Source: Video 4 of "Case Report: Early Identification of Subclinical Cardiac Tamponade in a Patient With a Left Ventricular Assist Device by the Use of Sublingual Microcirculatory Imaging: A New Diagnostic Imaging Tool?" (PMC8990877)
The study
The authors filmed the small blood vessels under the tongue of a 39-year-old man with severe heart failure, at intervals before and after he received a continuous-flow left ventricular assist device (HeartMate II). After implantation he had cardiac tamponade, treated by reopening the chest. They ask how the microcirculation looks at each stage.

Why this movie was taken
It is the last of four time points (day before implantation, day after, day 10, and before hospital discharge), recorded after the surgical treatment of the tamponade. Imaging is Cytocam incident dark-field (IDF) microscopy with a hand-held, pen-like probe; the field may shift with the hand or tongue. There is no dye or label: the image is greyscale and red blood cells appear dark, so vessels are seen by the cells in them. Single panel, 716 by 572 pixels, 104 frames. Frame interval and scale are not stated. The caption mentions red arrows, but none are visible in the first and last frames.

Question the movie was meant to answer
What is the state of red blood cell flow and vessel filling in the sublingual microcirculation at this time point?

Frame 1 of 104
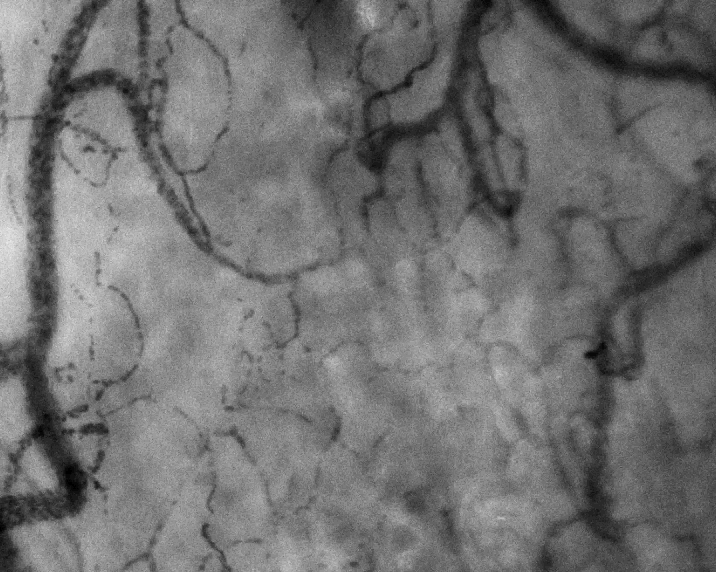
The movie shows the vessel bed beneath the tongue's thin mucosa, where arterioles feed capillaries that drain into converging venules. Oxygen leaves red cells mainly in the capillaries, so delivery depends both on how fast the cells move (convection) and on how many capillaries carry cells at close spacing (diffusion distance). Driving pressure, arteriolar tone and venous back-pressure set both. In this patient, a continuous-flow pump supports the left ventricle, and tamponade would have hindered cardiac filling and raised venous pressure. The recording asks how the bed is perfused now that the tamponade has been relieved.

At this instant, red cells fill the larger vessels as unbroken columns. Width and joining branches alone do not tell arterioles from venules; that needs the direction of flow. The long trunk and its arching branch look granular, as if cells or small clumps are separated by plasma, though illumination and noise may contribute. The finer capillaries hold cells in single file; several near the trunk appear as dashed trains with plasma gaps, while others form continuous threads. Capillary filling is therefore present but uneven, although vessels leaving the focal plane would also look interrupted. Haemoglobin absorption reveals only vessels containing cells, so empty capillaries would go unseen. Whether these cells are flowing, and how fast, needs the next frames.

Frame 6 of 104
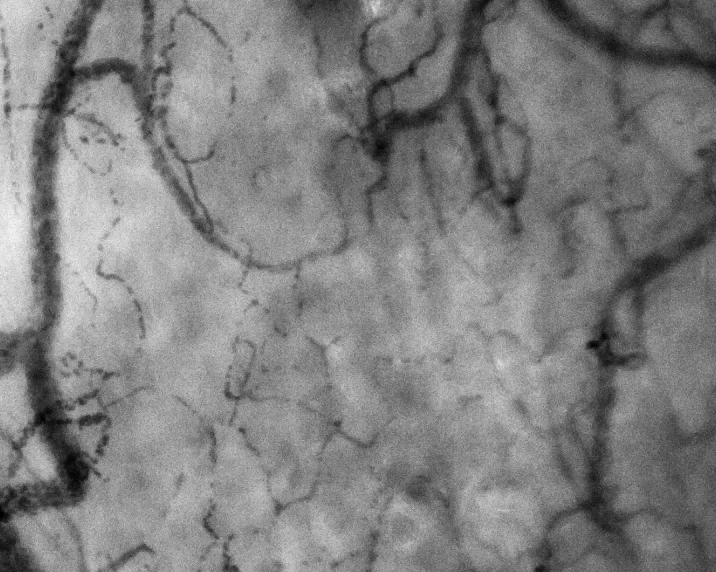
Red cells are moving through the capillaries, and individual branches change from well filled to sparse within a few frames. Below the arching vessel, the left side branch, barely marked at first, becomes a beaded line as its cells step slowly away from the arch. In the right-hand side branch, cells go the other way: the lower end of a continuous train retreats toward the arch over frames 3 to 5, leaving plasma and scattered cells. Further down, cells now outline a narrow loop, and a transverse capillary fills outward from the loop's base. The long capillary loop beside the arch becomes more broken. These changes exceed the small shift of the whole field.

Some gaps are therefore moving plasma in patent capillaries rather than lost vessels. Since the two side branches carry cells in opposite directions, their contrast is not simply the arch sharing cells unequally between them. Uneven partitioning of cells at diverging junctions deeper in the mesh (plasma skimming) probably contributes, as may small focus changes.

Beside the trunk, the curved and wavy capillaries act as one channel, whose trains advance toward the arch by about a quarter of the trunk's width per frame. In the trunk and arch the granular pattern rearranges too much between frames to follow by eye. The wide vessels stay filled throughout. Without timing, absolute speed cannot be read.

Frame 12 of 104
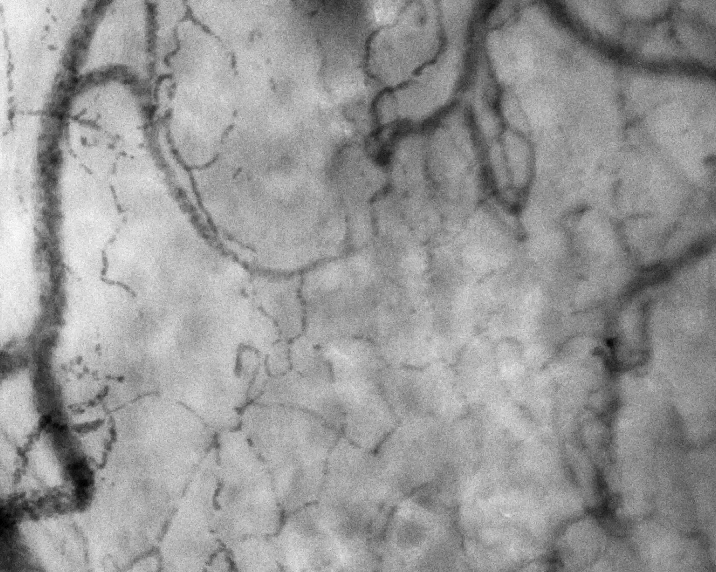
Capillary flow is strongly uneven, and in one branch it reverses. In the left side branch below the arch, dashes that had been stepping away from the arch stop around frame 10 and move back toward it. This link probably has almost equal pressure at its two ends, so small pressure changes turn its flow around. Beside it, the right-hand side branch now carries a continuous cell line between the arch and a small loop. Further down, the narrow loop loses much of its outline and then regains a compact train around its top, and cells fill an oblique capillary joining this network within two or three frames. Such refilling shows that these channels stay patent, which argues against lasting blockage.

At the trunk's lower bend, the thick beaded segments creep only about a cell or two over the whole interval, moving away from the trunk, so they are slow but not stagnant. Thinner capillaries leaving this cluster carry cells several times faster. The wavy capillary beside the trunk loses its lower train from the far end, in keeping with flow toward the arch. The wide vessels stay filled, with granules still changing too fast to follow by eye.

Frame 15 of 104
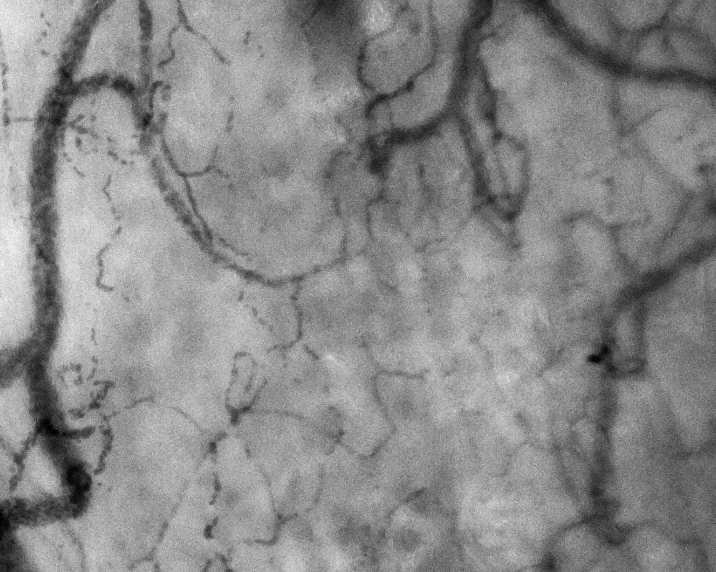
Slow capillary transport can now be followed directly. In the wavy capillary beside the trunk, the trailing end of the lower cell train shortens toward its bend in each frame while the upper train extends toward the arch. Both ends shift the same way, beyond the drift of the field, confirming flow toward the arch at about a fifth of the trunk's width per frame. No new cells follow the tail, so the curved capillary behind it is emptying.

Below the arch, cells leave the small loop and instead mark an oblique capillary that meets the right-hand side branch. Its cells move toward that branch, so this is a meeting point of two inflows draining toward the arch, and the change shows which inflow happens to carry cells. In the left side branch, dashes continue back toward the arch. The narrow loop further down regains both limbs, and an angular capillary in the neighbouring tissue becomes outlined, although focus may contribute there.

At the trunk's lower bend, a short segment becomes continuous with the trunk's edge, consistent with slow movement there. The wide vessels stay filled.

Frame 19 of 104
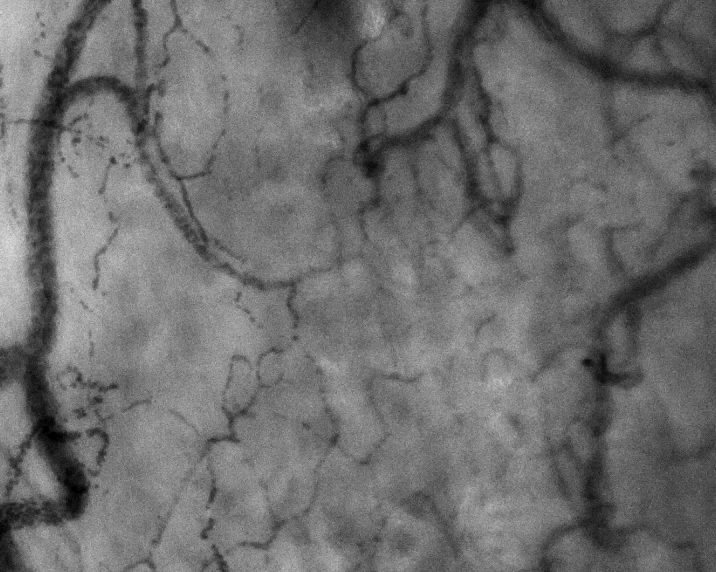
Red cells keep moving along the wavy capillary beside the trunk, but more slowly: their advance per frame falls to about half of what it was at the start. The hooked tail of the lower train draws up around the bend, while the upper train reaches the capillary cluster under the arch. Behind the tail only plasma follows, and the curved capillary that feeds this channel is now nearly empty of cells. The dashes below the bend belong to a separate inner capillary, whose trains keep their pace.

Further down, red-cell traffic shifts between pathways. The small loop refills as the oblique capillary beside it empties, and the transverse capillary beyond the narrow loop fades while another, running into the same junction, becomes outlined. Such exchanges probably reflect changing cell partitioning and small pressure differences among interconnected capillaries, although focus may contribute to the fainter segments. Inside the arch, the looping capillary's far limb also fills more continuously.

The beaded cluster at the trunk's lower bend has now rearranged through slow forward movement. The wide vessels remain filled, so the unevenness is mainly in the capillaries.

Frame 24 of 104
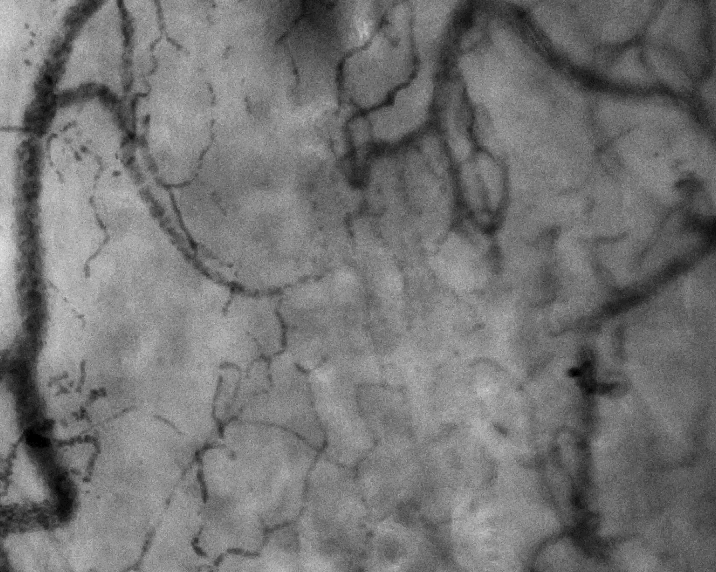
The capillary network keeps redistributing red cells, and neighbouring channels run at very different speeds. The transverse capillary beyond the narrow loop, which had faded, refills within one frame and then stays outlined, so the channel was patent all along. The angular path into the same junction meanwhile breaks up. Below the arch, the left side branch shrinks to a short stub at the arch because its dashes are running back toward the arch, faster than before, with plasma behind them. The right side branch stays well filled.

In the wavy capillary beside the trunk, the train continues toward the arch at its slowest pace so far, though it does not pause. Its front closes most of the plasma gap to the upper train, so cells are probably bunching behind slower ones ahead. The channel behind it is almost empty of cells.

The arch's lower limb shows clumps separated by pale gaps that change every frame, consistent with fast flow. A deeper wide junction fades only in the last frame, probably from focus or motion.

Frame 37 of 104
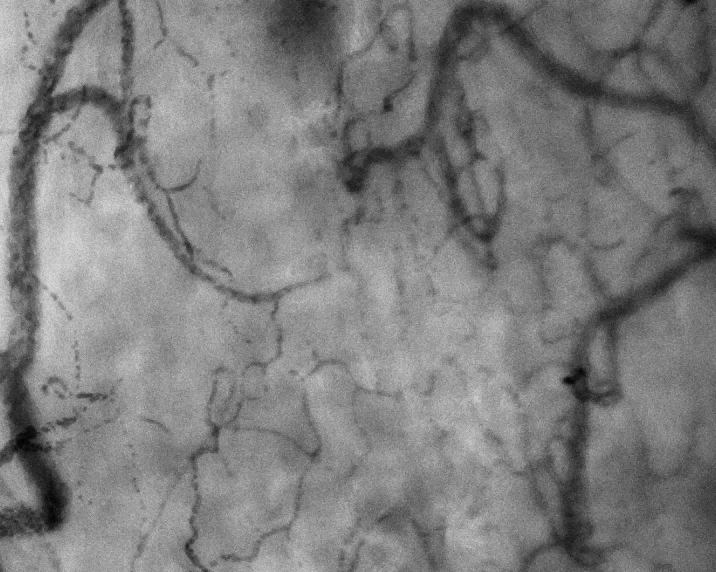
Red cells leave the cluster at the trunk's lower bend in steady trains. A beaded train climbs the straight inner capillary, turns obliquely and reaches the trunk's wall further along as spaced cells, moving about a quarter of the trunk's width per frame. The cells are lost from view at the trunk, so this shows arrival at the wall, not drainage: the capillary may pass across. The neighbouring hooked branch empties from its far end, its tail withdrawing toward the trunk's edge, while cells in the beaded vessel on the trunk's other side move away from the same point. A vessel crossing the trunk there would explain both. The whole cluster is moving, so it is not stagnant.

In the wavy capillary, the last cells of the train run on toward the arch at a recovering pace, leaving the curved and wavy channel almost empty before sparse new cells enter from the cluster at the end.

Meanwhile the pathway below the narrow loop becomes more continuous, carrying cells away from the loop, and the loop inside the arch thins to scattered cells. In the left side branch, backward drift toward the arch slows to a halt. The wide junction reappears almost at once and persists, supporting a focus or motion explanation for its brief fading.

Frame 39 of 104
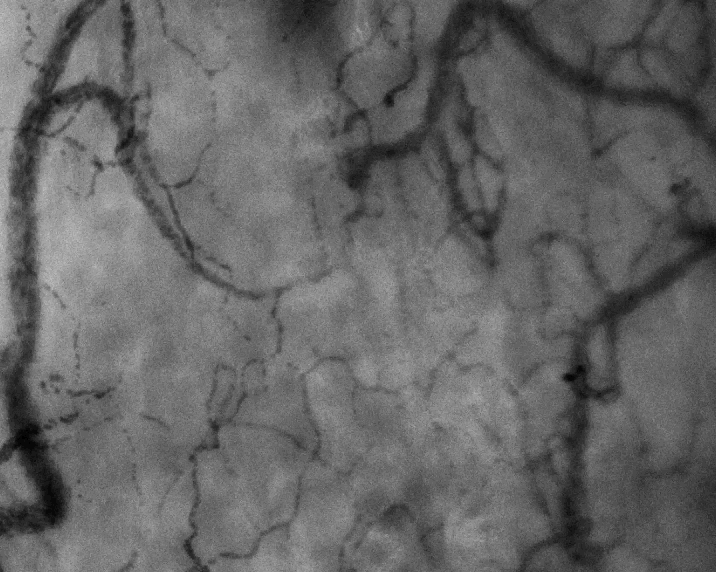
Capillaries continue to exchange red cells for plasma within one or two frames. In the ring-shaped capillary beside the deeper wide vessel, a plasma gap slides down the near limb to the junction, the clearest sign yet that cells there run toward that vessel. The limb farther from the vessel meanwhile holds an almost continuous line. Under the arch, a dashed capillary becomes a curved thread near the trunk. Such fast filling means these channels were already patent, though a small focus change could help outline the fainter capillaries in the middle of the field.

In the narrow-loop network, the line in the right-hand side branch ends short of the small loop, though the loop itself stays outlined. In the left side branch, cells have turned and now step slowly away from the arch. At the trunk's lower bend, the inner capillary keeps the same density of cells but moves more slowly than before. Gain and loss of cells in neighbouring branches is local, but a simultaneous change in speed elsewhere could be shared.

The trunk's darker, smoother column in the last frame accompanies dimming of the whole field, so it does not show greater filling.

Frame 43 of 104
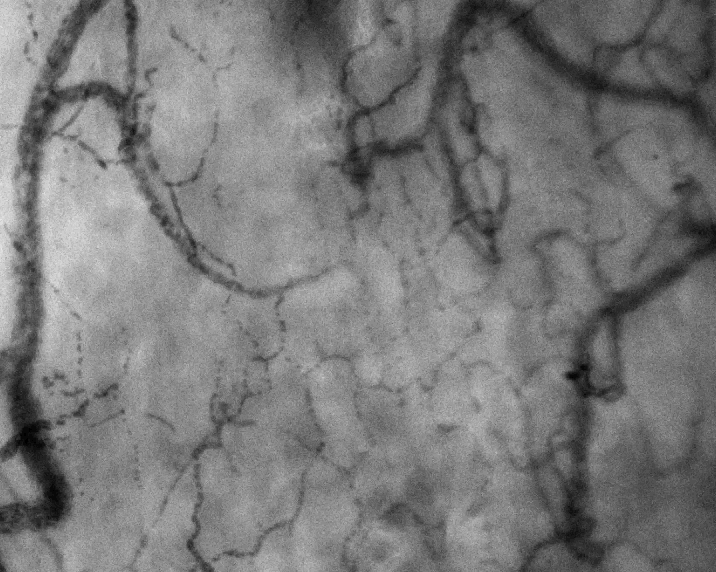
Red cells refill the near limb of the ring-shaped capillary behind the plasma gap that has just left it, and the line again reaches the junction with the deeper wide vessel. With the gap's passage this supports drainage into that vessel, which is therefore probably a collecting venule. The dark spot on this limb stays in place, so it is a bend in the capillary rather than the tip of a stopped train.

Around the narrow loop, filling is lost as an alternative pathway gains cells: both limbs break into dashes over the last two frames and the transverse capillary shrinks to a stub at the loop's base, after an oblique capillary meeting that base became outlined. The long limb beside the arch fills upward. Changing cell partitioning at the loop's base probably explains these exchanges.

Some changes of speed, however, coincide. Cells in the left side branch advance away from the arch, against their usual direction, while the other descending channel almost stands still and the inner capillary beside the trunk is near its slowest. A small shared change in driving pressure could do this, so it cannot be excluded.

The trunk and arch recover their changing grain as the field brightens, so their earlier smoothness was not a lasting change in flow.

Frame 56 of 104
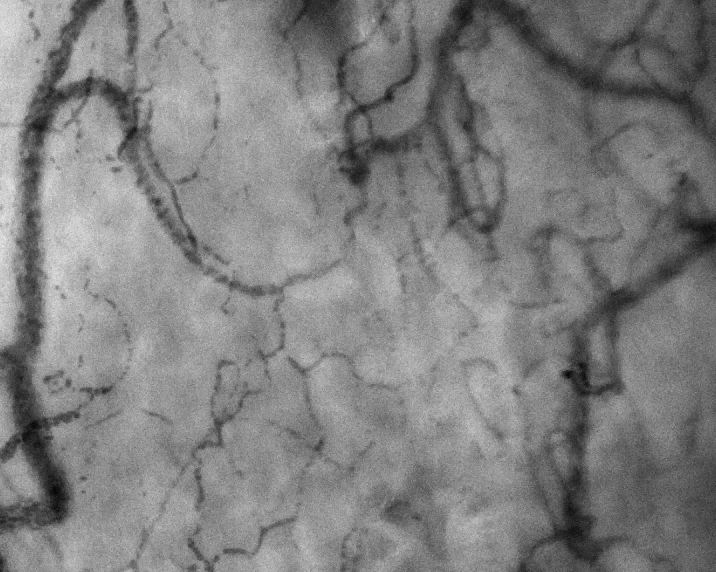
Red cells drain out of one capillary under the arch while neighbours refill, so patchy supply persists beneath continuously filled wide vessels. The connecting capillary between trunk and arch breaks up from its middle over several frames, until a pair of cells lingers near the arch, nearly stationary and probably in a channel with little driving pressure.

Beside the trunk, a new train leaves the lower-bend cluster, outlines the curved capillary and moves on toward the wavy one, so this emptied channel is being refed. The thick oblique segment at the cluster forms a denser line that appears to cross the trunk and continue beyond it, while its cells creep away from the trunk into the cluster. The inner capillary carries train after train to the trunk's wall.

Elsewhere exchange is faster. The transverse capillary regrows from the loop's base to its far junction within three frames, then later fragments. Plasma gaps run down the descending channel, away from the loop, by roughly a third to half of the trunk's width per frame. The left side branch turns again, its cells running back toward the arch, and the other descending channel starts moving at the same time, which favours a shared pressure change on top of local partitioning. In the arch, clumps step away from the trunk and round into the lower limb.

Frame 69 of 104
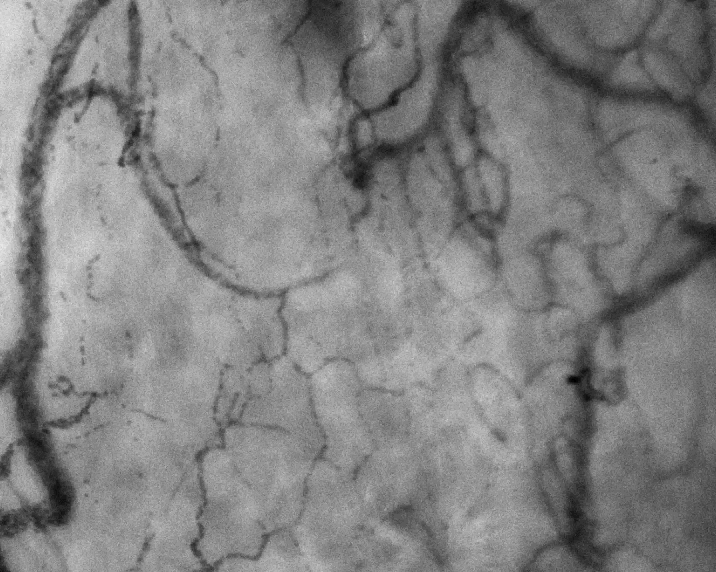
Several transport speeds coexist. In the curved capillary beside the trunk, the train's tail withdraws from the lower-bend cluster and rounds the bend stepwise until only its upright portion, in the wavy capillary, remains. Its front has meanwhile run far up the wavy channel toward the arch. The pace is steady, about a quarter of the trunk's width per frame. A plasma gap follows, and behind it a sparser train is already entering, so feeding is intermittent while flow is continuous.

Below the narrow loop, the descending capillary changes from dashes to a continuous line as its last gaps run away from the loop, while the oblique channel from the same junction empties to short segments. The right-hand side branch and its connections are now well filled, so cells outline most of a capillary mesh draining toward the arch. Reciprocal filling at the loop's base suggests shifting cell partitioning there. In the left side branch, a file of cells runs steadily back to the arch.

The lingering cell pair is no longer separate from the stub beneath the arch; probably it crept in, arguing against complete stasis. The wide vessels stay filled. The arch's smoother grain appears only in the last frame, so blur could explain it.

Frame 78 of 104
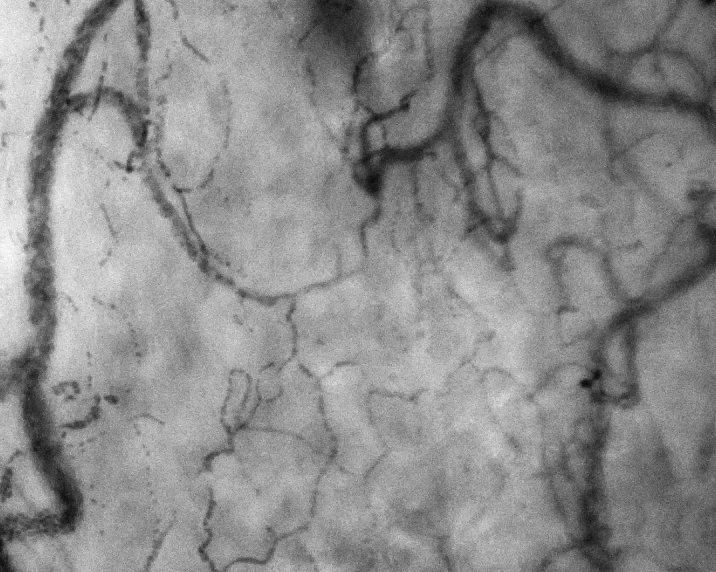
Steady slow trains and rapid exchange persist side by side. In the wavy capillary beside the trunk, the hooked lower train straightens as its tail rounds the bend and climbs toward the arch, while new dashes enter the tissue behind the plasma gap. Supply there is intermittent, not cut off.

The narrow loop regains both limbs within two frames and holds them along with its transverse capillary, and over the last frames a plasma gap leaves the loop's base and runs down the descending channel, with cells close behind it. The left side branch, whose cells had been running back to the arch, comes to a stop and begins to move the other way, and the other descending channel slows as it does so. Beside the deeper wide vessel, a small hairpin fills by mid-interval, and the ring-shaped capillary later loses most of its cells. Filling and emptying coincide, which favours shifting cell partitioning, but the paired changes of speed suggest a small shared pressure change as well.

By the end, cells outline a thin link from the arch's lower limb to the central deep vessel, suggesting the two are connected, though focus may help. The arch's returning grain supports blur as the cause of its brief smoothness.

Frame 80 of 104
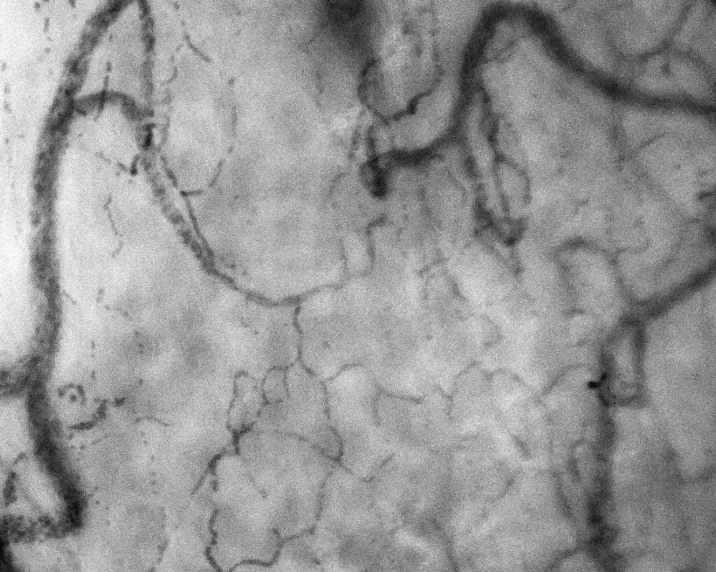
Red cells sweep through parts of the capillary mesh within two frames, while the trains beside the trunk advance at their usual modest pace. The clearest passage is in an oblique capillary below the narrow loop: cells first mark only its far part, then its whole length, then mainly the end at the loop's base. That order suggests a train running toward the junction, though with two steps separate trains could look the same. The small loop beside the narrow loop also fills and holds its cells. In the descending channel, the plasma gap moves farther from the loop and dashes follow at the top, so the gap was a passing one.

In the wavy capillary, both trains move on toward the arch and the space between them only narrows slightly, as expected when they travel at similar speed. In the left side branch, cells now step away from the arch.

The link from the arch's lower limb toward the central deep vessel stays outlined, but its end at that vessel is now interrupted. The deep vessel's loops change appearance at the same time, so a focus shift could explain this, and the connection remains probable rather than shown.

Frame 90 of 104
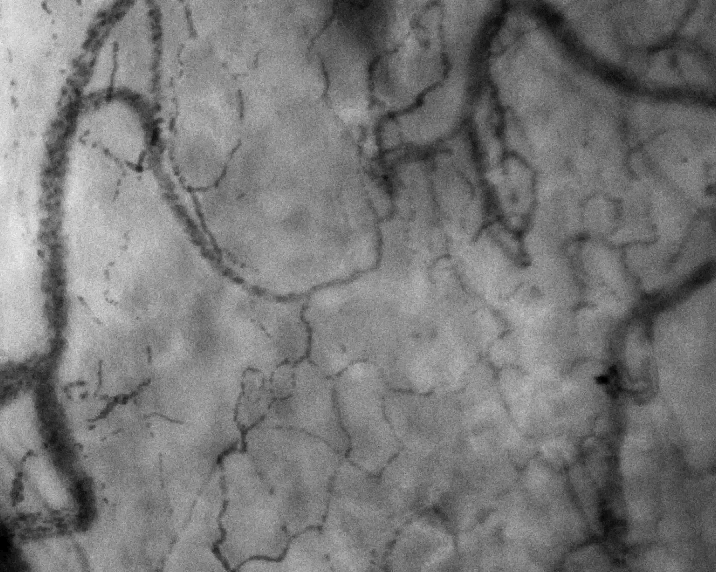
Trains continue to be released from the cluster at the trunk's lower bend. The front of the beaded train advances stepwise along an oblique capillary and turns into the curved channel toward the arch, somewhat more slowly than before. A second, shorter train climbs the inner capillary and heads for the trunk's wall. On the trunk's other side a faint capillary lies in line with it and carries spaced cells away from the trunk at a similar pace, so the inner capillary probably passes across the trunk rather than emptying into it. In the wavy capillary, the lower train moves on toward the arch and sparse dashes round the bend behind it, confirming intermittent supply.

Below the arch, the narrow loop keeps both limbs for most of the interval, then turns patchy, while the descending channel closes its plasma gap. In the left side branch, cells step away from the arch until about frame 86 and then turn back; the other descending channel and the inner capillary are near their slowest during the same frames. This repeats an earlier coincidence about forty frames before, and so points to a slow, shared fluctuation in pressure.

The link from the arch's lower limb now reaches the central deep vessel as a continuous cell line, strengthening the case for a connection. The deep junction fades in the same frame, however, so changed focus may have helped reveal it. The wide vessels stay filled.

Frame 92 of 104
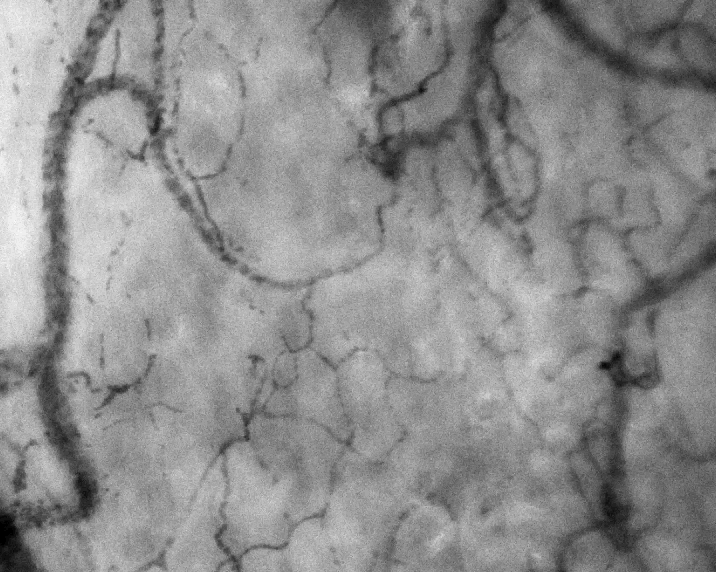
Red-cell traffic again switches between routes around the narrow loop, while trains beside the trunk advance more slowly. Over two frames the loop's left limb loses its outline, leaving cells at its top and along the opposite limb. Meanwhile, the transverse capillary from its base becomes continuous, and the neighbouring small loop appears as a ring. An oblique channel leaving below the narrow loop also becomes a nearly unbroken thread. Filling and loss side by side favour changing cell partitioning at the loop's base, although a focus change may help reveal the fainter threads.

At the trunk's lower bend, the front of the oblique train turns upward into the curved capillary, which leads toward the arch, and the inner train climbs toward the trunk's wall, both beyond the field's shift. The hooked capillary nearer the trunk becomes more continuous with the cluster, suggesting it may help feed it. The long loop beside the arch fills its far limb.

The deep junction darkens as the thin link to it becomes interrupted again, so that connection remains probable. The wide vessels stay filled; the trunk's smoother grain accompanies field movement.

